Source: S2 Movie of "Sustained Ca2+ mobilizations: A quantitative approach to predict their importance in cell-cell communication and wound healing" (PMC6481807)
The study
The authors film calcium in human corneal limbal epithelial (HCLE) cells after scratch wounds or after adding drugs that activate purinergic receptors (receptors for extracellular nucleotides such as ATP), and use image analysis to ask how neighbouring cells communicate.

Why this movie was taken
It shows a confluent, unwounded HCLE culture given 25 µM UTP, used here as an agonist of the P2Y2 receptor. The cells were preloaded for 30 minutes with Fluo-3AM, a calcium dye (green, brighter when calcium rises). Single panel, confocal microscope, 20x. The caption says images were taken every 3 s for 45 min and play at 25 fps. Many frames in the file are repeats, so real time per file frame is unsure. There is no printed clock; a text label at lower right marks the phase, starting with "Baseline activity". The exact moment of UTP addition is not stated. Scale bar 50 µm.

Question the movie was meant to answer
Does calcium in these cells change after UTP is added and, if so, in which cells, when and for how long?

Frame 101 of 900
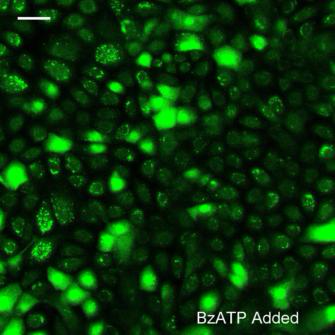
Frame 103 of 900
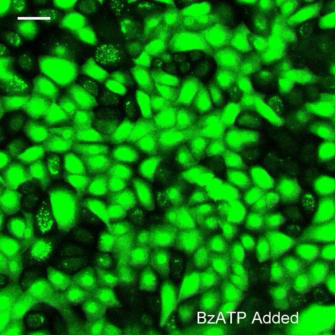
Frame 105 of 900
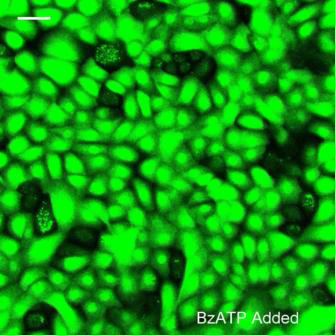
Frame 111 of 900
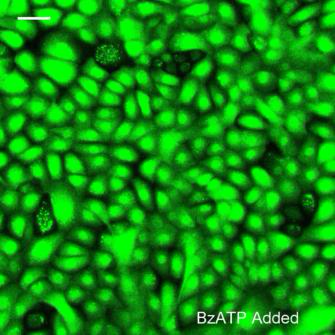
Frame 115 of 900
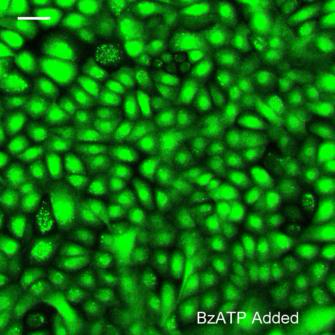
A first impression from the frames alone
The first cells to answer the drug appear to be the cells that later restart calcium firing. Comparing cell positions by eye, many cells lit at frame 101, when only about 40 of 240 had responded, are lit again in the sparse refiring. They include the cell right of the rounded cluster (frame 180), the right-edge leader (206, 257, 334), the lower-left pair and a lower-right cell (206, the latter again at 308), a left-edge cell (308), several touching cells of the burst below the cluster (283), a cell by the triangular one and a small cell above it (283, 359), and the upper-left cell lit at 359. That last cell's neighbour, which joins at 360, was not an early responder, so early responders may start the waves and later responders may follow. If about one cell in six was early, this overlap looks far above chance. The notes treat onset delay and pacemaking separately. A lasting difference between cells, such as receptor number, store filling or IP3-receptor sensitivity, could set both. By established knowledge, excitable cells with a lower threshold both respond sooner and lead. After about frame 500 some refiring cells were not early (for example those lit at 693 and 822), so the active set may widen with time.

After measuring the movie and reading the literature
First cells to answer are likeliest to refire
In one sheet of corneal cells given a calcium-raising drug, 30 of the 40 cells that answered first flashed again within minutes, against 14 of 186 later ones, and how early a cell answered went on predicting whether it joined the later flashing.

Not tested, and not testable from these files: a second drug pulse, receptor staining, or a vehicle control. The link is seen; its cause is not.

When the drug reaches this sheet the cells do not light together. Forty of 226 are bright at frame 101, most follow by 103, and 71 are slower. The sheet falls quiet and sparse flashes return. By frame 361, 30 of the 40 earliest cells had flashed again, against 14 of the other 186. All 14 were in the next onset class, and none of the 71 slower responders had refired. Four early cells never refired.

Onset and number of later flashes correlate at -0.68. Brightness, size, position and edge do not explain this (partial -0.69); nor does the length of the first response (partial -0.61). Shuffling identities inside 40-pixel blocks never reached the count, and every quadrant agrees.

Two later tests sharpen the reading. Among 175 cells silent until frame 501, earlier first responders were still likelier to join (6/10, 45/94, 5/51, 1/20). But among the 44 cells already active, onset did not predict how often they fired later (rho 0.07). Onset therefore predicts who joins, not how fast members fire.

The other agonist movie agrees: 138 of 179 early cells refire from frame 301, against 21 of 69. A spatial front inflates this, and the locally corrected link is only -0.16 to -0.33. That is one culture per agonist. On-screen labels and Fig 2B suggest the two captions are exchanged, making this film BzATP; Fig 6A's control curve does not fit neatly.

The simplest explanation is a lasting difference in sensitivity, or in the threshold for calcium release. Lasting differences in drug access, and coupling between neighbours, remain possible contributors.

That early cells lead waves is weakly supported. They start 95 of 183 waves, but they also fire more; within multicell waves they start 26 of 40 against 20 expected, and before 361 there is no clear excess.

The paper analyses events only after the first response and does not make this comparison. Sensitive first responders are known in arterial endothelium, and islet first responders also lead later oscillations. What is left as new is the link from first-response order to later recruitment in a corneal epithelial sheet, within the passages I could read.

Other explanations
1. Drug arrival or lasting local access (about 15%). S3 has a clear front (onset against y, rho -0.56), which inflates its link. In S2, early cells are scattered and beat 40 px shuffles. Bath mixing should remove a mere arrival difference long before the late recruitment. Lasting shielding by overlying cells is not excluded.
2. Coupling and clustering (about 10% as the main cause). Neighbours fire together, so cells are not independent. Against: isolated early cells 11/15; non-early cells beside early ones refire by 361 at 11%, against 6% farther off.
3. The first response primes the cell (about 3%). Duration correlates (rho 0.38) but adds nothing once onset is held.
4. Dye loading, focus or segmentation (about 2%). Peak, baseline and area do not predict refiring in S2 (rho 0.06, -0.13, -0.04). In S3, peak (0.13 to 0.22) and baseline (-0.23 to -0.25) do correlate weakly and many cells saturate, but the partial rho stays near -0.5. In S2, brightness did carry weight beside early onset for refiring by 361 (logistic 2.1 against 1.5), although a brightness-matched shuffle gave at most 18 against 30.

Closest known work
Nearest, PMC4836367 (opened, passages): arterial endothelium given acetylcholine; the most sensitive cells activate first, sit in clusters denser in M3 receptor, and the signal pattern approximately repeats on re-application. Same: lasting sensitivity differences set order in a sheet. Left as new: in the passages read, first-response order is not linked to which cells fire later in the sustained phase.
PMC9506623 (opened, passages): islet first responders keep their place over time and also lead second-phase oscillations, less than a distinct leader class. Same question; differs in excitable, gap-junction-coupled cells and glucose.
PMC5199124 (opened, passages): epithelial ATP responses differ in latency through pre-existing cell states; no link to later firing in passages read.
PMC6180170 (opened, passages): hepatocyte waves explained by cell parameters and coupling.
PMC10750190 (opened, passages): NRK waves start in single cells; no onset rank.
PMC9117764 (opened, passages): later corneal paper; nothing on this in passages found.
PMC6409003: not opened, abstract opening only.
Older hepatocyte work on latency and oscillation frequency is recalled, not checked.

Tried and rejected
As sole causes: dye brightness, peak, area, edge and x/y position; drift and repeated frames; adjacency to early cells; duration of the first response.
Failed or weak for the claim: onset against later count among already active cells, rho 0.07; leader role before 361, 7 of 8 against 6.6 expected; 14 non-early cells refired by 361, and several without an early neighbour firing just before; S3 link falls to -0.16 after local correction in its earliest window.
The first reader's cell lit at 693, matched by position to cell 151 (onset 103), had already fired at 230, so widening does not begin only at 500.

